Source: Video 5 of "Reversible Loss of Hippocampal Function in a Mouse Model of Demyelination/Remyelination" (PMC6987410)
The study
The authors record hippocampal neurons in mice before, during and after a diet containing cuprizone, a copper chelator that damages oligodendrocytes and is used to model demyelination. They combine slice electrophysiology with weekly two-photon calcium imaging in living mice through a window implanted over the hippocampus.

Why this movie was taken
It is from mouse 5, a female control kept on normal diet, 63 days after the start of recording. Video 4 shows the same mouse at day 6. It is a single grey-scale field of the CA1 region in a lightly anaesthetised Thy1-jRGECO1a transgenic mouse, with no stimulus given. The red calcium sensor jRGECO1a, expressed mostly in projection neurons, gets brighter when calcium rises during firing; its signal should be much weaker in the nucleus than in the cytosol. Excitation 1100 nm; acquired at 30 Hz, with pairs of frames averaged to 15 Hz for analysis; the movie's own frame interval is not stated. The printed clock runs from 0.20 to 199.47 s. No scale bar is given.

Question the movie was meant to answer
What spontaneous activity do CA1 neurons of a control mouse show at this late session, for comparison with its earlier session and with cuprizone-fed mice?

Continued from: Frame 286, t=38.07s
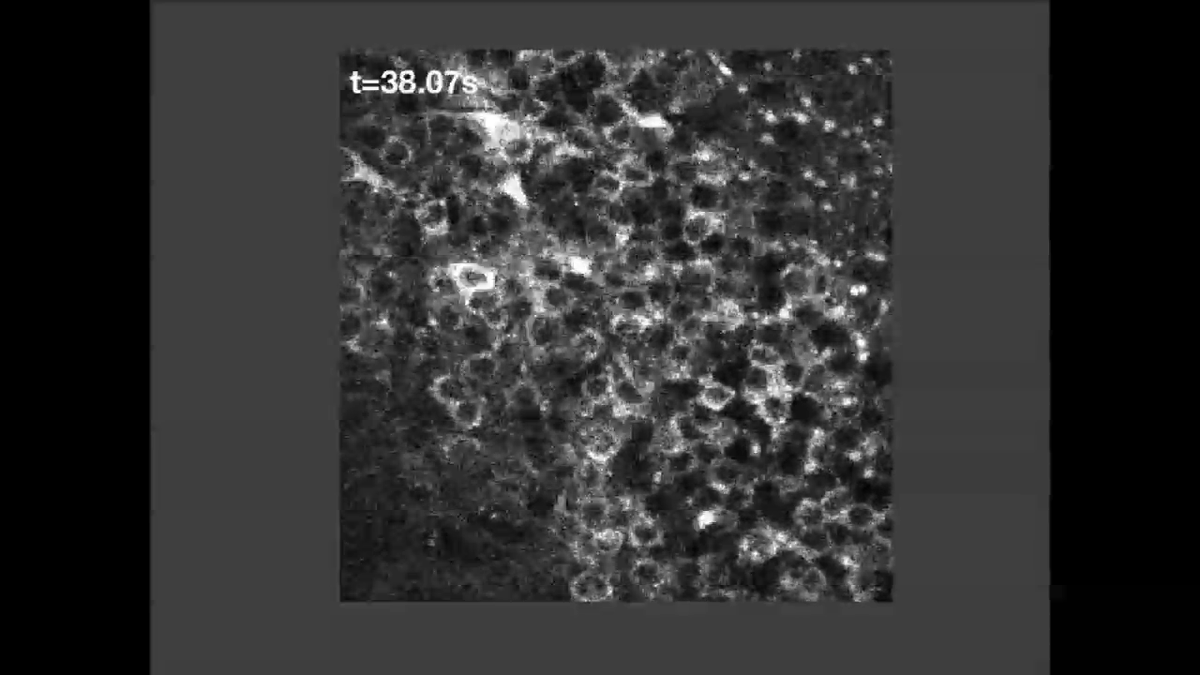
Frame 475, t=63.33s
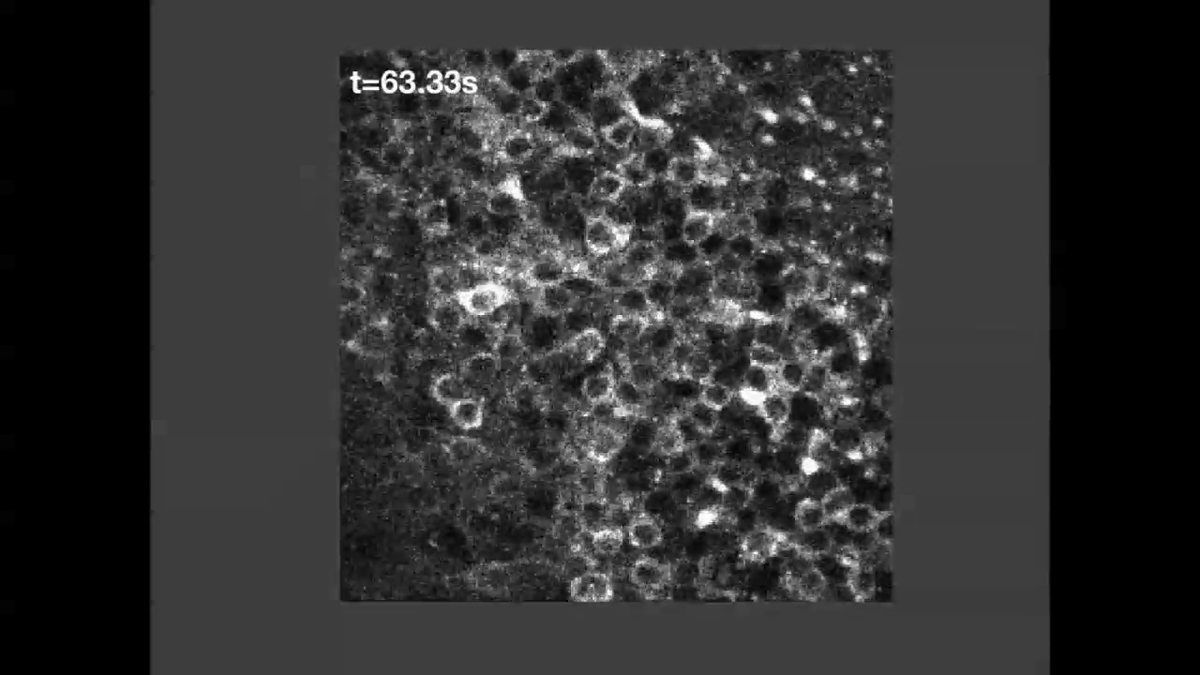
CA1 neurons keep alternating between small firing groups and lulls. One larger group is active between 44.47 and 45.67 s, including the lower-edge soma, somata near the layer's left edge and the compact spot; by 46.47 s few cells are strongly active, chiefly one upper-left soma. Several more are bright at 50.87 s, fewer at 54.93 s and a new set at 58.93 s. Three closely packed somata on the left are bright at different times: one at 38.07 s, the next at 50.87 and 63.33 s, and a third, with its tapering process, at 58.93 s. Crowded neighbours therefore need not fire together, which suggests each receives largely its own synaptic drive. The lower-edge soma fires at about 42, 45 and 59 s, so the same cells are reused.

The oblique process and a wedge at its upper end brighten at 45.27 s, and a large tapered soma just above them at 45.67 s, as though they were one neuron with its dendrite. Yet the process is brightest at 52.87 s while that soma is dim, so its parent cell remains uncertain. The compact spot peaks at other moments, near 40.1, 44.9 and 53.7 s, which favours a separate overlying cell. Most neurons stay dim, and no layer-wide burst appears.

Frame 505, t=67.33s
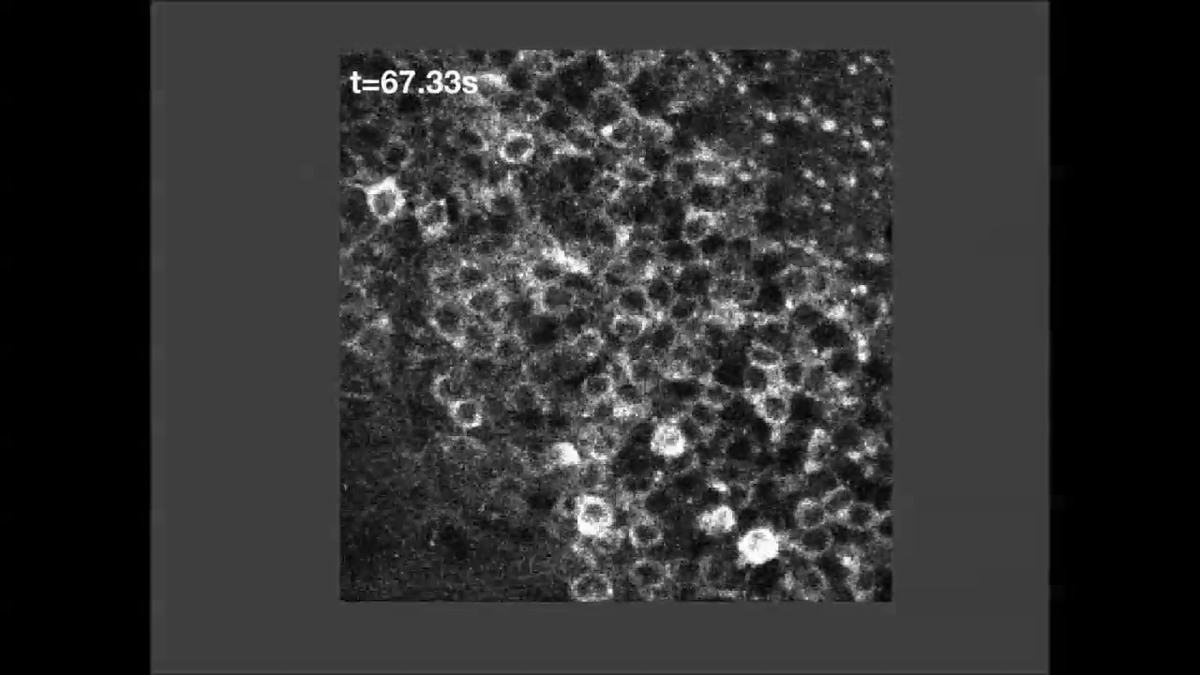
CA1 neurons pass through a lull of under a second, then a larger group fires with staggered onsets. Most cells active at 63.33–64.13 s have faded by 64.53 s. The lower-edge soma is nearly a solid disc by 64.93 s, an angular soma with a thin process is bright by 65.33 s, and three more somata by 66.13 s, one of them re-brightening after its 64.13 s peak. Some of these fade by 67.33 s while new cells light up lower in the layer. Onsets spread over about 2 s suggest loosely elevated excitatory drive rather than one synchronous input. One soma fires while its touching neighbour stays dim, again pointing to largely private input.

A slender process brightens at 66.13 s and is nearly gone 0.4 s later, while several somata stay bright. This fits a dendrite, whose high surface-to-volume ratio clears calcium quickly. It runs toward the compact spot, but the spot was already bright at 65.73 s and remains so at 66.53 s, when the process has faded. The spot also peaked at 64.13 s, when the oblique process that reaches it was still faint. Its independent timing again favours a separate overlying cell.

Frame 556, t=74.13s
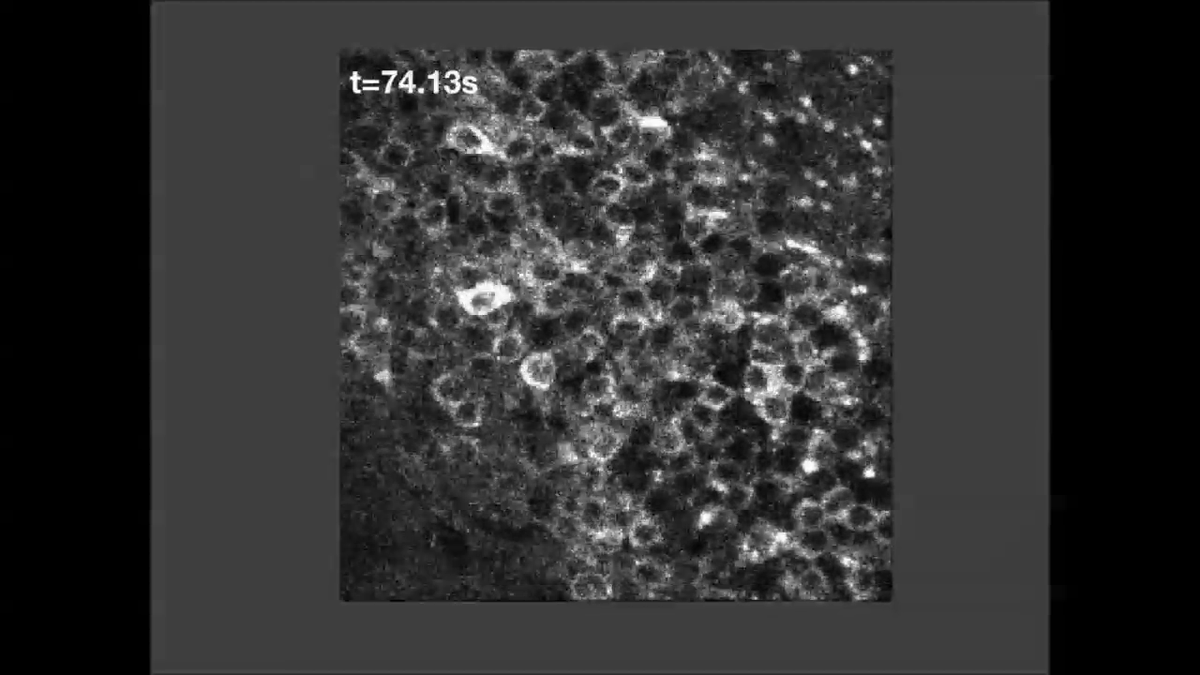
CA1 neurons end the larger burst of activity quickly, fall into a lull, then resume firing in successive small groups. Most of the strongly active somata low in the layer have faded by 68.53 s; one on the right, nearly a solid disc at 67.33 s, keeps a weaker, patchy signal. By 69.73 s several scattered somata are bright, including two in the upper layer and an intense one near the lower edge.

Three neighbouring somata there are bright in turn: one at 67.33 s, the next at 69.73 s, and the lower-edge cell by 70.53 s. Steps of 0.8 s or more are far too slow for synaptic relay, so independently timed bursts are likelier than activity spreading between them.

At 71.73–72.93 s, bright profiles are mostly compact and lack a visible nucleus, probably somatic caps or dendrites of cells centred outside the optical section. By 74.13 s three ringed somata higher up have brightened, one intensely with tapered ends, while most neighbours remain dim.

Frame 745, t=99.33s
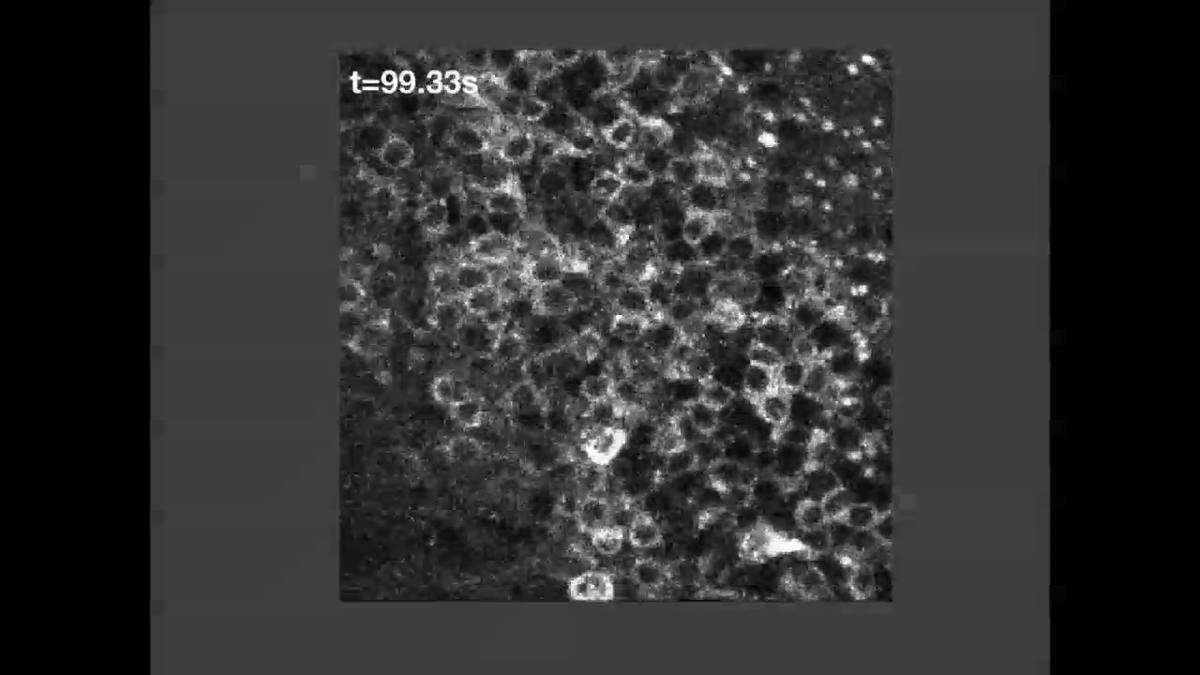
CA1 neurons stay sparsely active over these 25 s, and much of the activity seen comes from cells that fire again. The angular soma at the upper left rises at about 75, 78, 84.5, 86.5 and 95 s, dimming between, so it fires separate bursts. The uneven gaps, from about 2 to 8 s, argue against a regular rhythm and suggest irregular drive to an excitable cell. Two touching somata at the layer's left edge fire on different schedules: the lower one repeatedly, most intensely at 90.5 s while its partner is comparatively dim, and the upper one clearly only at 87.33 s. That again points to largely private input.

At 94.93 s an angular soma near that edge lights up with several thin processes radiating from it, and it is nearly dim about 0.8 s later. It may be a pyramidal cell with calcium spreading into basal dendrites; an interneuron is possible but less expected with Thy1. The lower-edge soma fires several bursts, including one at the same moment and another by 99.33 s, when a tapered soma and a compact profile are also bright. No layer-wide burst appears.

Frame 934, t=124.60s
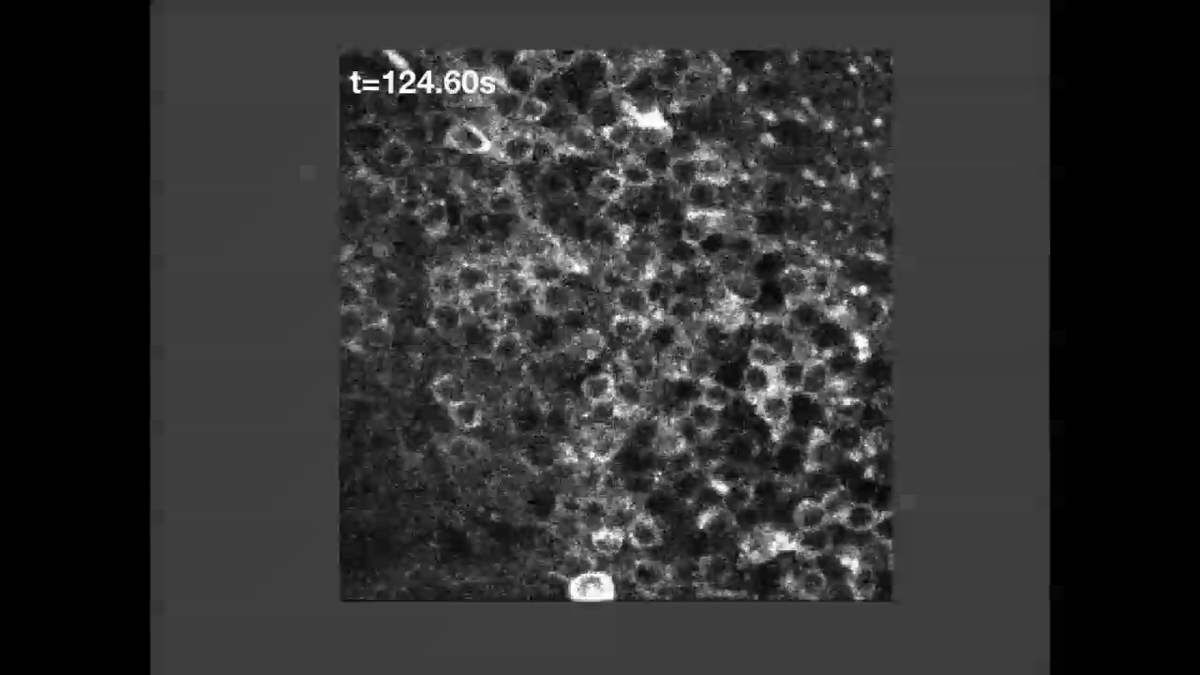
CA1 neurons keep firing sparsely, and the same cells return to activity on their own schedules. The lower-edge soma is bright at 99.33 s and again near 107.5 s, stays dim from 111.80 to 120.60 s, rises weakly at about 121 s and is nearly a solid disc at 124.60 s. It probably fires repeated bursts, the last with an especially large calcium rise. An upper-left soma is bright at 111.80 and 120.60 s, but dim at 116.20 s and when the lower-edge cell peaks, so the two do not share one common drive.

Network activity still waxes and wanes: only one soma is intense at 103.73 s, more than half a dozen profiles are bright at 111.80 s, and few at 116.20 s before another small group appears.

At 107.80 s the oblique process and the compact spot at its lower end are bright together, but they are not in step. The spot is bright from about 106.5 s, the process joins at 107.4 s, and the spot peaks again near 108.5 s after the process has faded. At about 101 s the process lights up without the spot. A separate overlying cell therefore remains the better reading. No layer-wide burst appears.

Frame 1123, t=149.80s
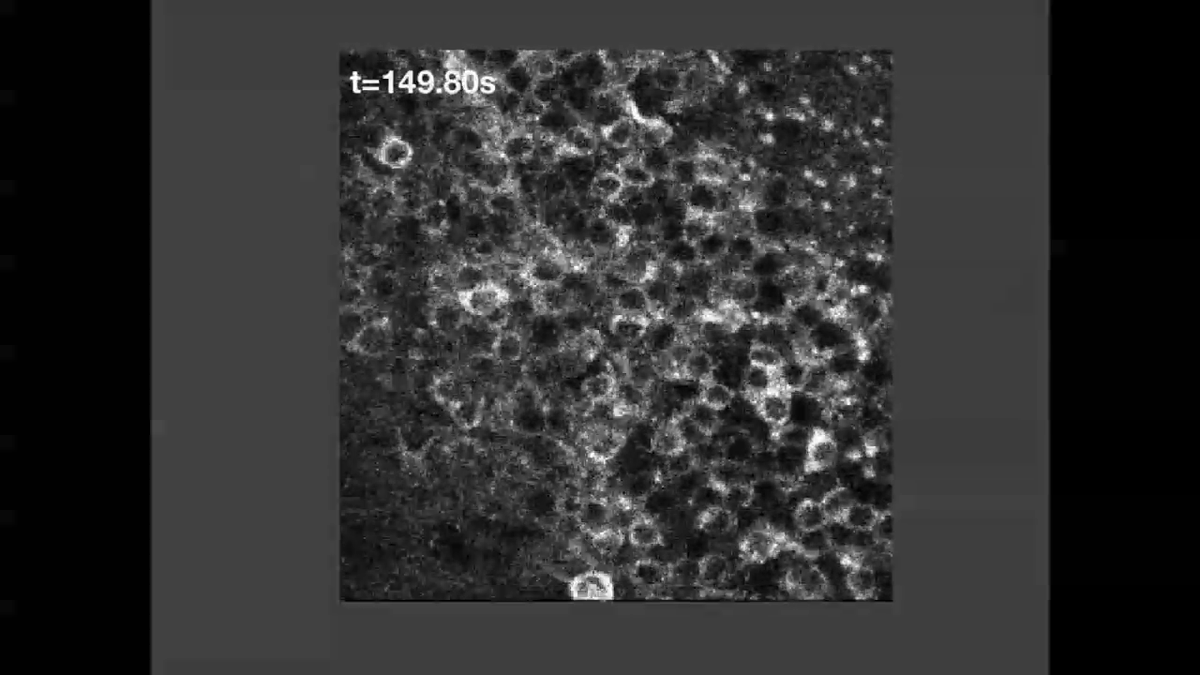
CA1 neurons stay sparsely active over these 25 s, with lulls between small firing groups and the lower-edge soma returning repeatedly. After its 124.60 s burst, that soma fires at about 135 s, twice between 141.4 and 143 s, and again by 149.80 s. The gaps range from about 1 to 10 s, so these bursts are not regularly rhythmic. At 149.80 s its ring is less intense than at 124.60 s, suggesting a smaller calcium rise.

At 128.60 s, four scattered somata are bright together, one as a solid disc, while the lower-edge cell is dim; one of the four had started about a second earlier, and by 133.00 s all have faded. Brief shared excitatory input could explain the overlap, but so could chance. One soma low on the right dominates at 137.40 s, and a compact body and the soma just below it at 145.40 s.

At 147.4 and 149.0 s the cell lying beyond the layer's edge, with its radiating processes, lights up again, so the rise first seen there at 28.47 s was not a one-off. A tapered soma is intense at 148.2 s. By 149.80 s, somata at the upper left, middle left and right have joined the lower-edge cell. Most neighbours remain dim, with no layer-wide burst.

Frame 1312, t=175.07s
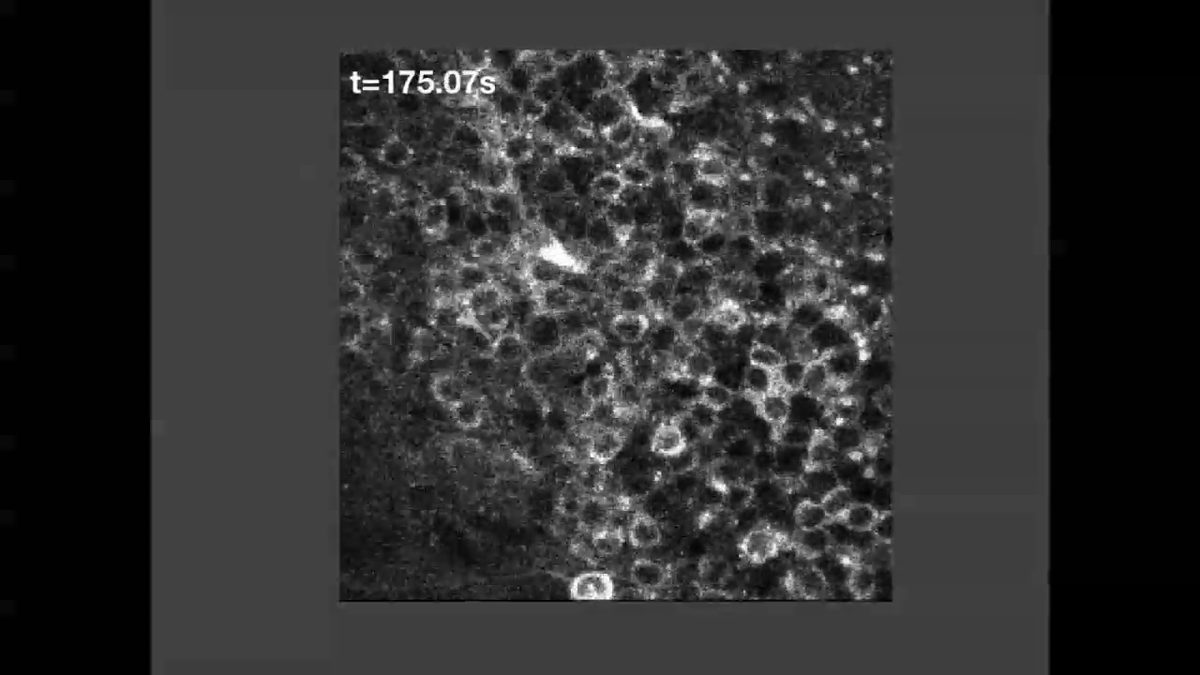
CA1 neurons keep firing sparsely, with several cells reused on different schedules. A soma low in the layer becomes nearly a solid disc at about 152, 154.20 and 166.67 s, also fires at about 163.7 s, is dim at 171.07 s and moderately bright at 175.07 s, so it fires separate bursts. The lower-edge soma fires at about 157, 167, 170 and 175 s, only once close to that cell's bursts.

An upper soma is bright at 158.20, 162.27 and 171.07 s; its touching neighbour clearly joins only at the last. Input to such pairs may therefore be partly shared, or their bursts may overlap by chance.

At 158.20 s, several compact or elongated profiles are bright toward the side where somata thin out, probably dendrites or somatic caps, though slight focus movement could contribute.

The oblique process is bright at about 161.7–162.3 s while the compact spot at its lower end is weak, and the spot is bright at 166 s while the process is faint. This dissociation favours an overlying cell. At 175.07 s a wedge-shaped body beside the process, distinct from the spot, is intense before the process itself brightens. No layer-wide burst appears.

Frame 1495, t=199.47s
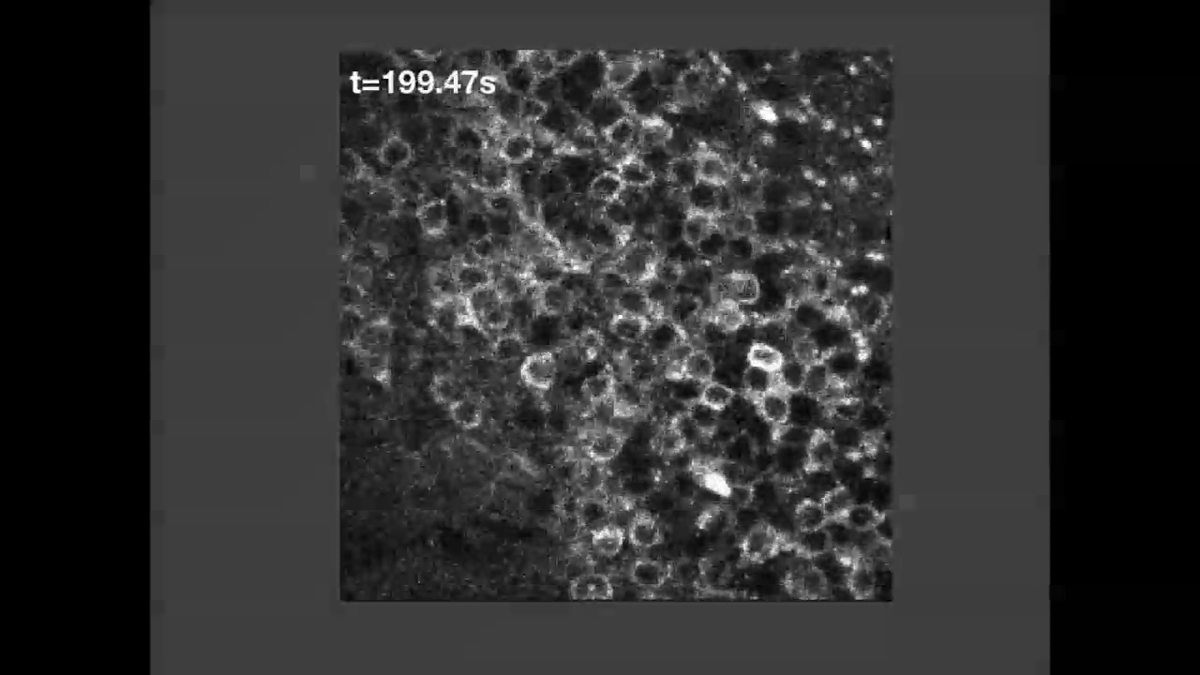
CA1 neurons end the recording as they began, firing sparsely and in turn, with lulls between small groups. The lower-edge soma remains among the most active: it rises at about 178.5, 181.3, 183.7, 188.6 and 191 s and weakly near 196 s, with dim periods such as 187.07 and 195.47 s, so it fires several separate bursts. Two nearby upper-left somata are bright at 179.07 and 183.07 s respectively. Few cells are strongly active at 187.07 s; different compact bodies then dominate at 191.47, 195.47 and 199.47 s, the last alongside a ringed soma on the right. The cell beyond the layer's edge lights up again at about 177 and 183 s.

The compact spot is bright at about 185.7 s, only weakly so by 187.07 s, and rises again near 190 s, while the oblique process shows clearly at about 195 s without it. This again favours an overlying cell.

Most somata keep dark nuclei. Nuclear filling is taken as a sign of unhealthy cells and was not seen when these Thy1 lines were first described (PMC6181368). No layer-wide burst appears. Whether this activity differs from day 6 or from cuprizone-fed mice needs those recordings.

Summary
CA1 pyramidal neurons integrate excitatory input from CA3 and entorhinal cortex under local inhibition. When they fire, calcium enters the cytosol and jRGECO1a brightens; as calcium is cleared, the signal decays. Here scattered somata fired in turn while most neighbours stayed dim. The cells bright at 0.20 s had faded within about a second as others lit up. Activity waxed and waned: groups fired near 9, 16 and 18.5 s with lulls between, at least five somata brightened within 0.4 s by 35.27 s, and a group with staggered onsets followed at about 65–67 s. Most large rises took one 0.4 s step and fell by half within about 0.8 s. That is slower than the 110–180 ms half-decay reported for these mouse lines in visual cortex (PMC6181368) where the fall took longer than one step, so those events were probably bursts. Several cells returned repeatedly, notably the lower-edge soma (about 36 rises). Slender processes, probably dendrites, also brightened, and a cell beyond the layer's edge fired at 28.47 s and again from about 147 s. At 199.47 s firing was still sparse, and most somata kept dark nuclei.

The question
At day 63 this control mouse shows sparse, mostly asynchronous activity: brief somatic calcium transients in changing small groups, separated by lulls, with some cells reused. The frames at 18.47 and 99.33 s show a busier and a quieter moment; 0.20 and 199.47 s show the pattern persisting. No layer-wide burst appeared: sampled every 0.4 s, at most about 14% of some 150 active profiles were raised at once, typically about 5–6%. Events shorter than 0.4 s could still be missed. The movie answers the descriptive question clearly but not, alone, the comparison. The day-6 movie of the same mouse, measured the same way, looks alike (about 150 active profiles, at most 12% raised at once), but different fields and display scaling make that only a rough match, and cuprizone-fed mice were not compared.

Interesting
1. The lower-edge soma rises about 36 times in 199 s, against a median of about 8 for active profiles, at irregular gaps of about 1–14 s. It is not unique: an angular soma and an upper-left soma at the left side rise about as often, and a compact body low in the layer more often. They may be more excitable or receive stronger input. I am confident that they recur, but not why, and bright cells are easier to count. Matching cells across sessions would show whether such cells are stable; patch recording could test their excitability.

2. Small groups brighten close together, as at 35.27 s, then lulls follow. The number of active cells varies somewhat more than when each cell's record is shifted independently in time, so chance alone is an incomplete explanation; weakly shared excitatory drive or fluctuating inhibition is likely, with moderate confidence. No clear rhythm stands out. In other work, general anaesthetics decorrelate CA1 activity (PMC8016109), so light anaesthesia may contribute to the asynchrony. Simultaneous field recording could test whether groups follow sharp-wave ripples.

3. The oblique process and the compact spot at its lower end overlap at 107.80 s, but across the movie their signals are unrelated, whereas the process brightens as one along its length. The spot is probably an overlying cell; confidence is fairly high. The process's own soma was not identified: a tapered soma at its upper end brightened just after it at 45.67 s, but not at its other peaks such as 52.87 s. A fine focal stack or sparse labelling would show what joins.

